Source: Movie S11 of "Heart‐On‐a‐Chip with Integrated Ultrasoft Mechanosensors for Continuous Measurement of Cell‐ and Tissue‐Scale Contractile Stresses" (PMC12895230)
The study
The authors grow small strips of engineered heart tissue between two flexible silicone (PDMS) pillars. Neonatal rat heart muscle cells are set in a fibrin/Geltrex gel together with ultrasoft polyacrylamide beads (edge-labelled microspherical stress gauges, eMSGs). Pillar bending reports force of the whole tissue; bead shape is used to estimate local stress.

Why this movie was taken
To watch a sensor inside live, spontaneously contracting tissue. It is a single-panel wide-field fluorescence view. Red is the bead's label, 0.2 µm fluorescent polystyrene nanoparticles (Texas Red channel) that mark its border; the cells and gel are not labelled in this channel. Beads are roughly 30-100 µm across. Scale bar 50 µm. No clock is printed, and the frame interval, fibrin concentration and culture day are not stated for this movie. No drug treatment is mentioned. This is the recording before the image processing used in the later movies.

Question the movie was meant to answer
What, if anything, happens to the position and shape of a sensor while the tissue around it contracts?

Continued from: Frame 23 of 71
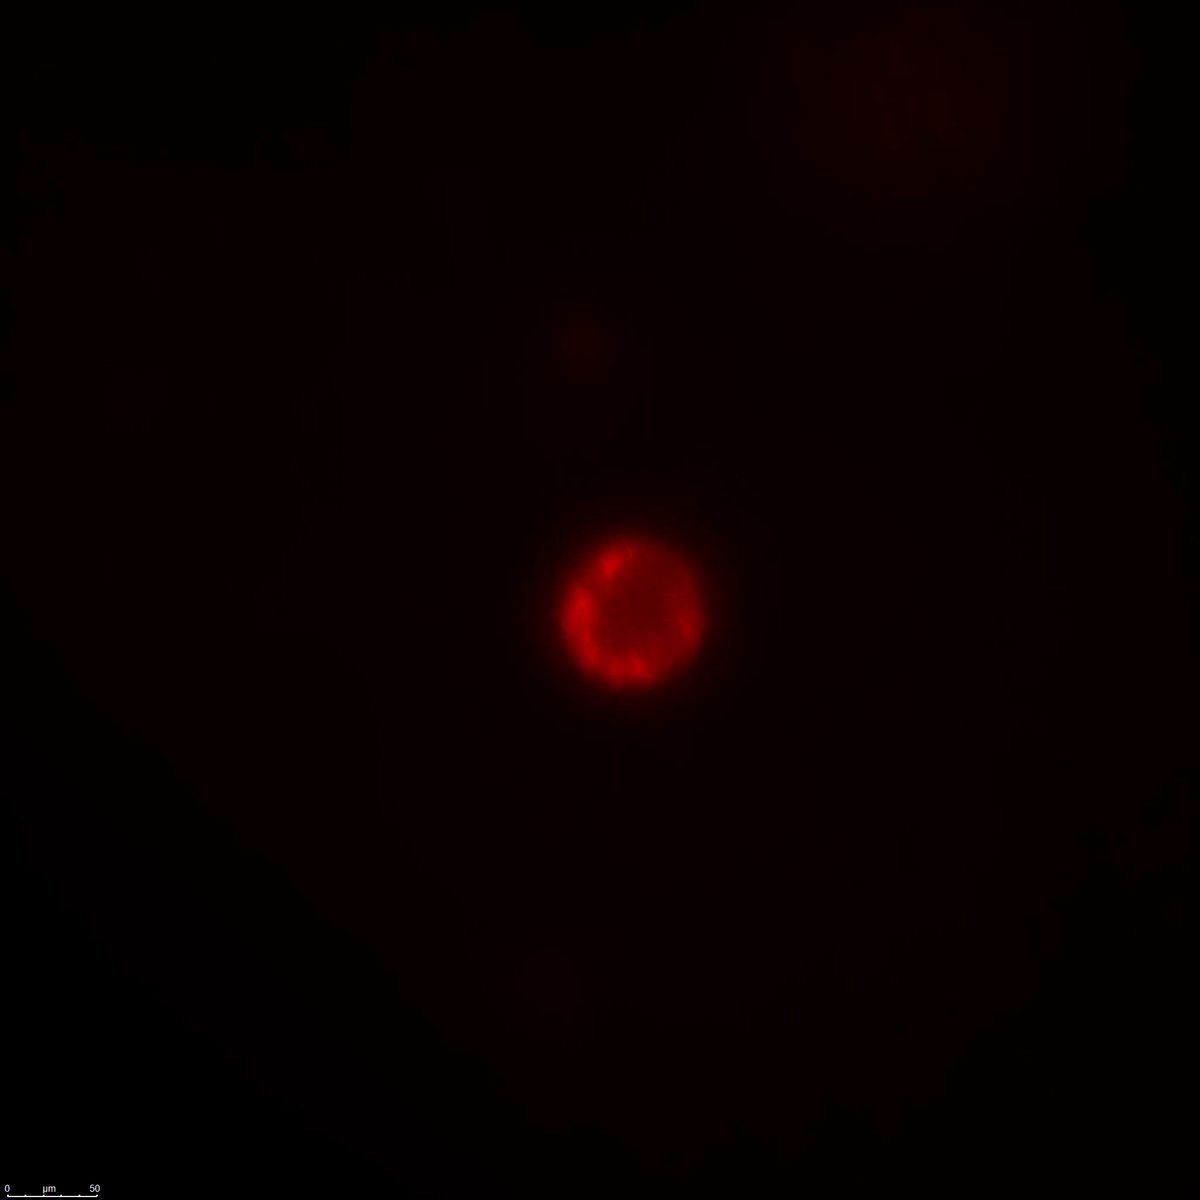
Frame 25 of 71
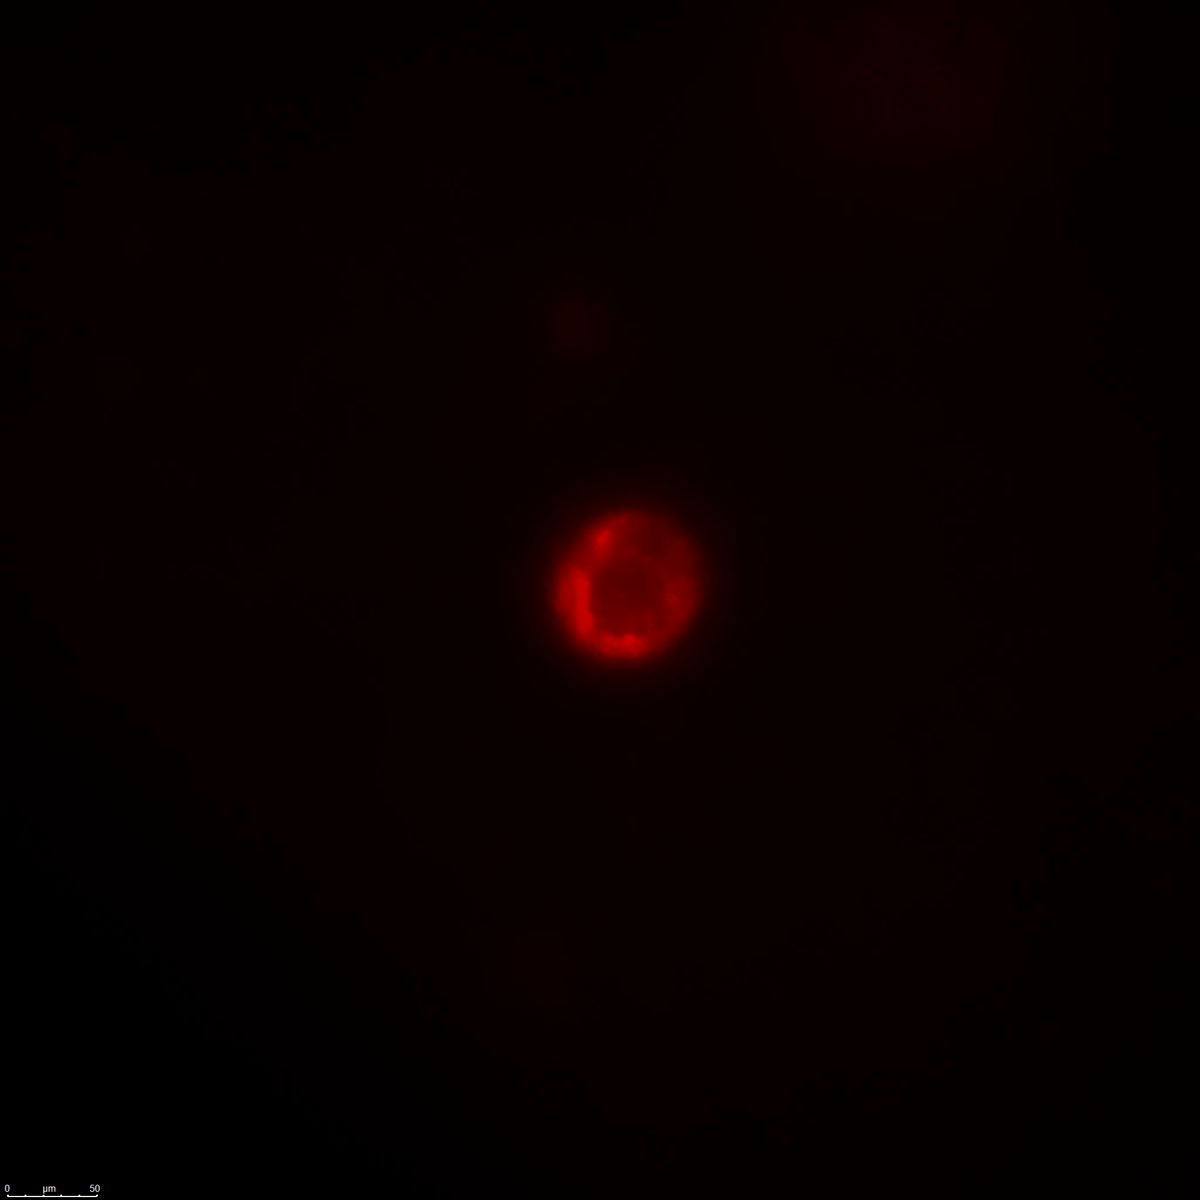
The myocytes have probably started a sixth beat just after recoil from the fifth. The tissue first carries the sensor another 5 µm away from the faint neighbouring bead, to within about 1 µm of its resting place, which supports reading frame 23 as relaxation. By frame 25 it sweeps the sensor about 19 µm back, as expected if a new calcium rise re-engages cross-bridges. This sweep follows the fifth beat's by three frames, the same short spacing as between the second and third beats, with no rest resolved; spontaneous firing is irregular here, though sparse sampling could distort the intervals.

The neighbour follows by about 15 µm and the gap stays within 1-2% of 150 µm, so local shortening between the beads remains unresolved.

The sensor ends almost exactly where frame 22 left it, and it is again about a tenth longer than wide along the same oblique axis, with its nanoparticle patches inside a softer outline. The match suggests that each contraction loads or shifts the bead in the same way. A small uneven load is plausible, but a repeatable displacement or tilt along the viewing axis could look alike, so strain is not proven.

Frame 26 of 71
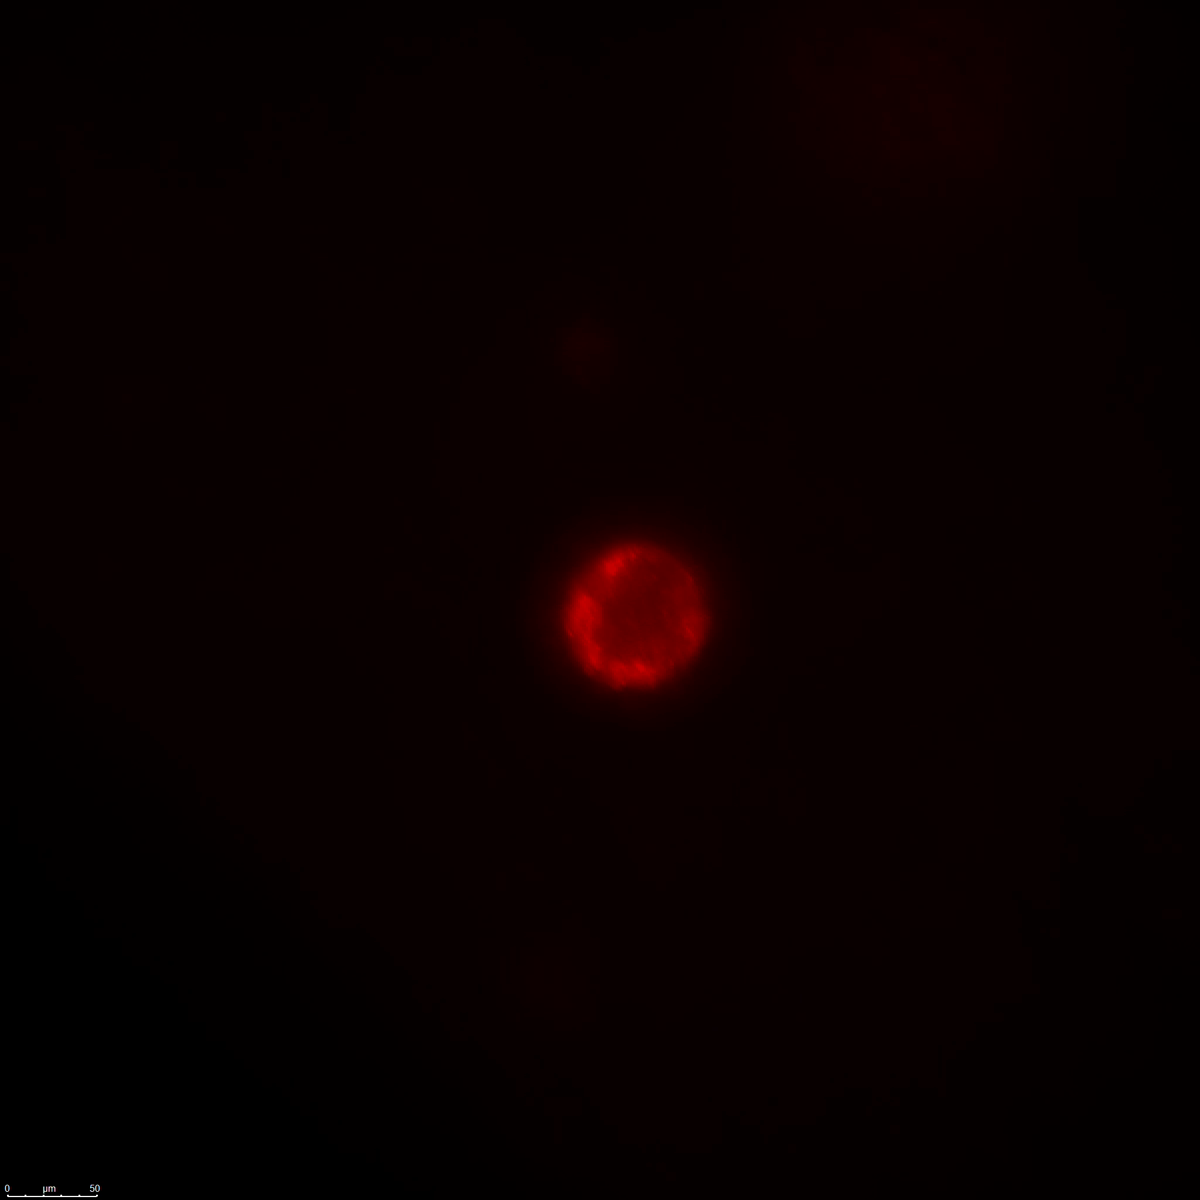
The tissue is probably relaxing from its sixth beat: as calcium is pumped away and cross-bridges detach, the stretched gel and bent pillars can pull the myocyte network back. It carries the sensor about 16 µm in one step, nearly retracing the 19 µm sweep before frame 25 and leaving it about 3-4 µm from rest. The fifth beat also reversed one frame after its sweep, but recovered only about 13 µm, so either recoil is faster this time or sampling caught a different phase. Peak shortening again falls between samples.

The faint neighbouring bead follows by about 15 µm, so transport remains shared, and any change in the gap is too small to resolve.

The nanoparticle patches return to the sensor's border in the same order. Its oblique long axis shortens by about 3 µm while the short axis stays the same, taking it from a tenth longer than wide back to its resting 5-6%. Release of a small load or recovery of focus could each do this. No clear directional strain or rotation persists.

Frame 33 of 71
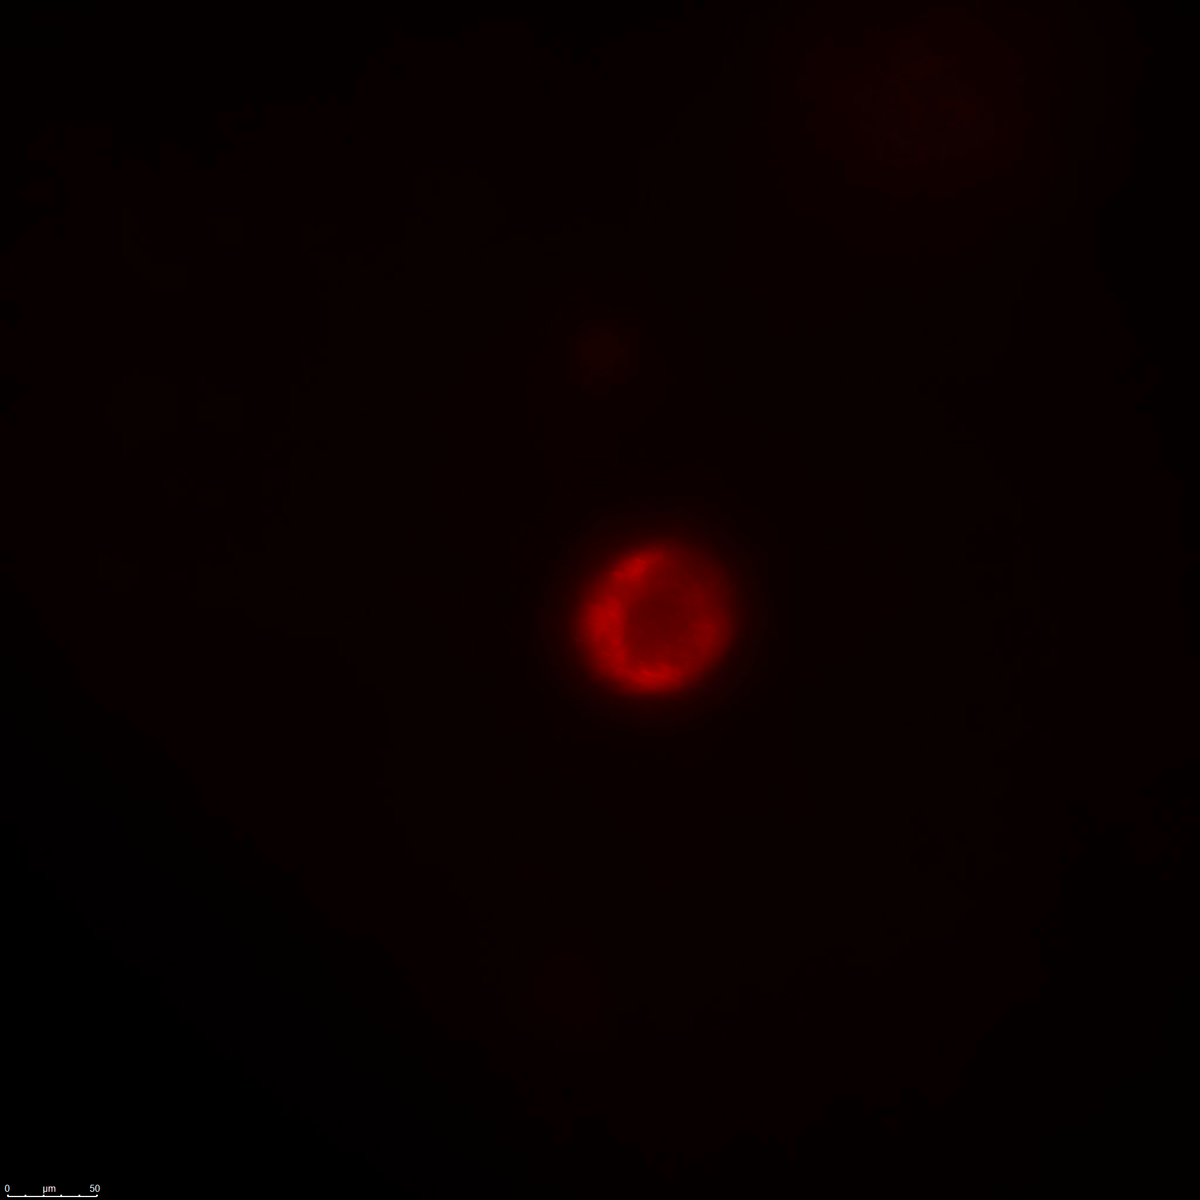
The tissue finishes relaxing, rests for its longest period yet, then probably begins a seventh beat. The sensor drifts about 3 µm to frame 27 and only about 1 µm more through frame 32, which supports frame 26 as recoil after the sixth beat. During this rest the bead keeps crisp nanoparticle patches in unchanged order and stays nearly circular, about 5% longer along the same oblique axis as in frame 1. That small oval is therefore its resting shape here; resting tension in cells and gel or the bead's own form could cause it. After several closely spaced beats, so long a pause strengthens the case for irregular firing. In other work, rat engineered heart tissue can beat in bursts separated by pauses [PMC4160570].

By frame 33 the myocytes carry the sensor about 8-9 µm, mainly sideways relative to the faint neighbour, which follows about equally. The shift is to the same side as at frame 17 and opposite to that at frame 5, so early shortening elsewhere in the strip need not begin in the same region each time. The bead looks larger and more oblique, but its patches are blurred by displacement along the viewing axis plus motion, so strain remains unproven.

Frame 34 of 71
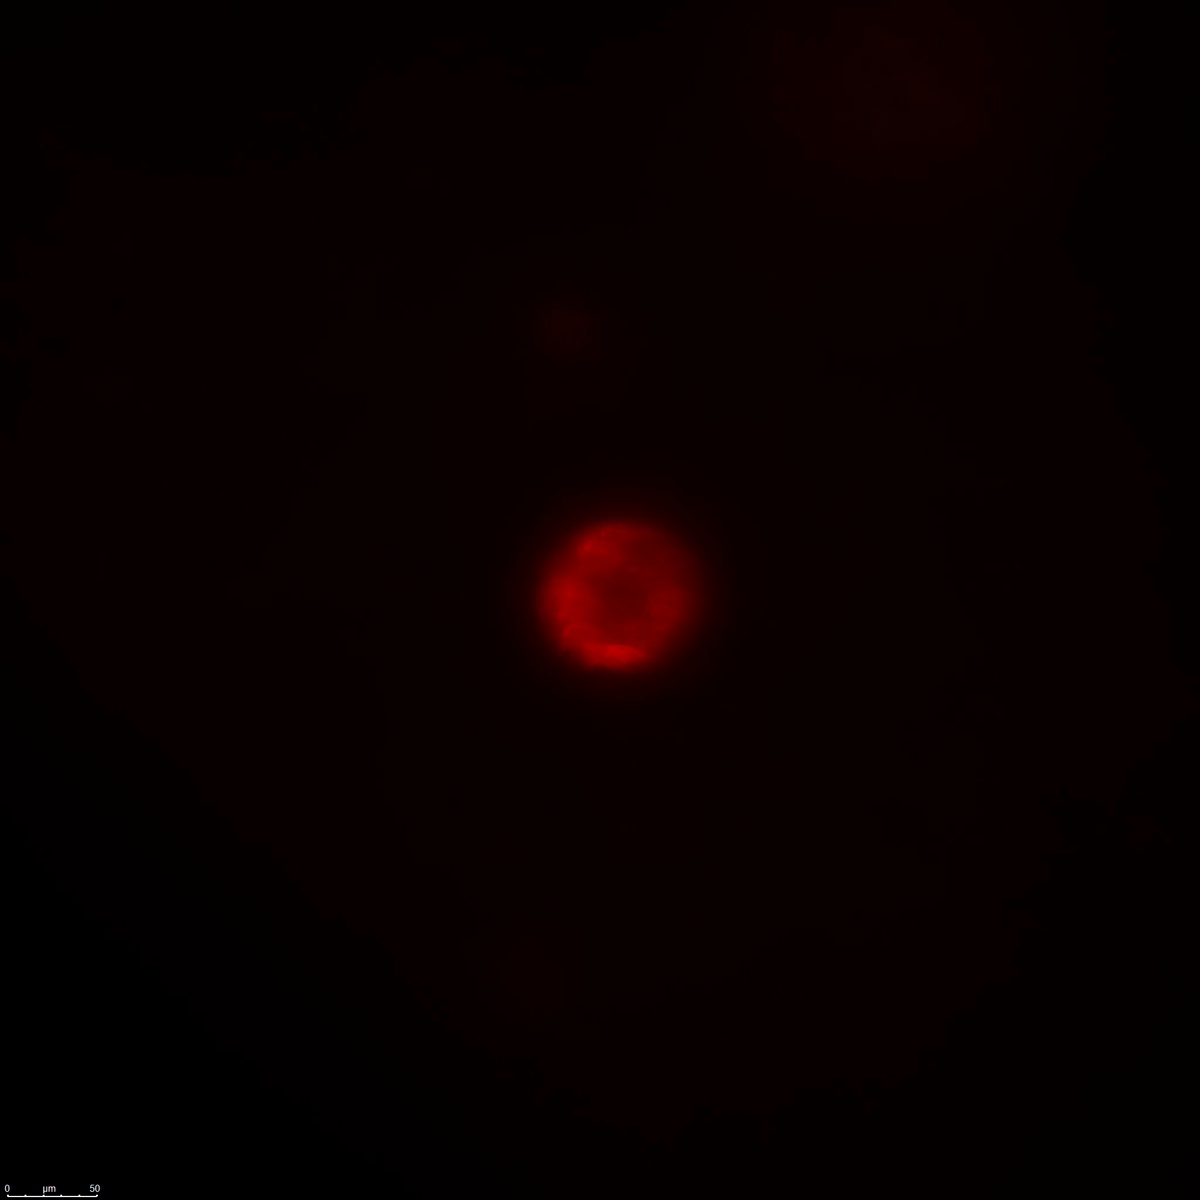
The myocytes are now probably in the fast shortening phase of the seventh beat, with the calcium rise engaging cross-bridges through much of the coupled network. The tissue carries the sensor about 24 µm, the largest single-frame step so far, after the sideways start before frame 33. Much of that length comes from crossing back over the starting side: measured from rest, the bead is now about 18-19 µm away, close to earlier beats. A pause in heart muscle generally lets sarcoplasmic reticulum stores and release channels recover, so a slightly stronger beat is possible, but the larger step alone does not show it.

The faint neighbouring bead moves almost as far in the same direction, leaving their separation near 150 µm. This favours bulk transport by tissue shortening elsewhere in the strip over shortening between the beads.

The sensor has lost some of its oblique look, remaining a few percent longer near its path. Its nanoparticle patches keep their order but spread inside a soft outline, suggesting renewed displacement along the viewing axis, so directional strain stays unproven.

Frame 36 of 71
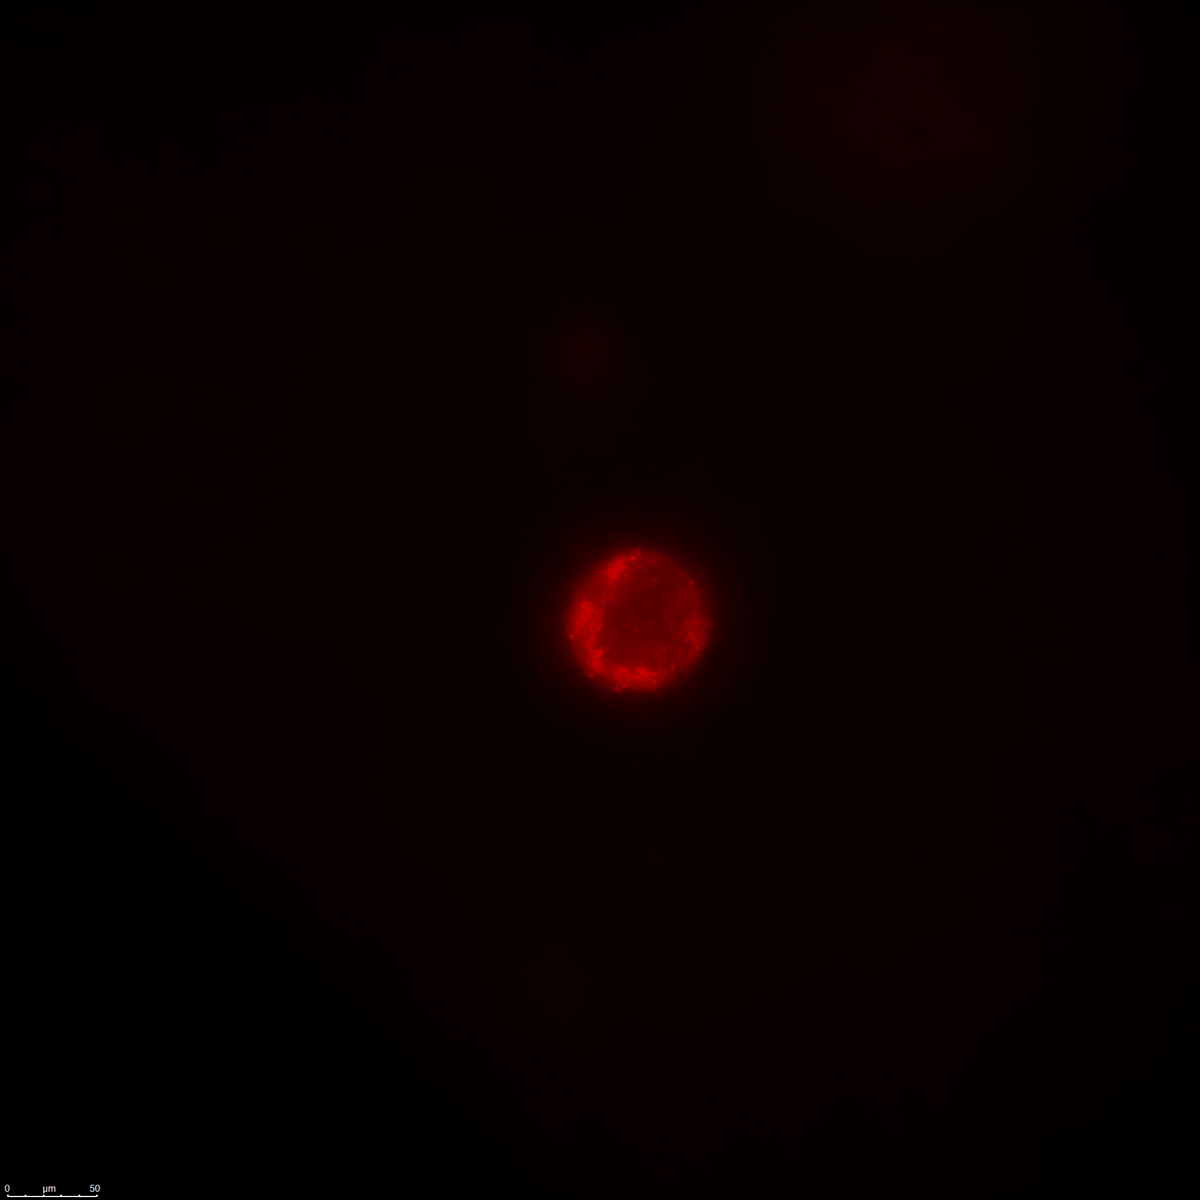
The tissue is probably relaxing from its seventh beat, with calcium being cleared, cross-bridges detaching, and the gel and pillars drawing the myocyte network back. It carries the sensor about 10 µm, then 8 µm, away from the faint neighbouring bead, the direction of recoil after the fifth beat. The path curves, becoming more sideways in the second step, so regions of the strip may be relaxing at slightly different times. This tapering closely matches frames 13-15, and the bead ends within about 1-2 µm of where it lay during the long rest, so recoil is essentially complete.

The neighbour covers a similar distance and their separation barely changes. The tissue between them therefore shows no clear re-lengthening, further favouring bulk transport.

The sensor narrows to nearly circular. Its nanoparticle patches are streaked obliquely at frame 35, then sharp and unchanged in order, so frame 34's larger outline was probably mostly defocus and motion. Little in-plane strain or rotation remains after the largest sweep.

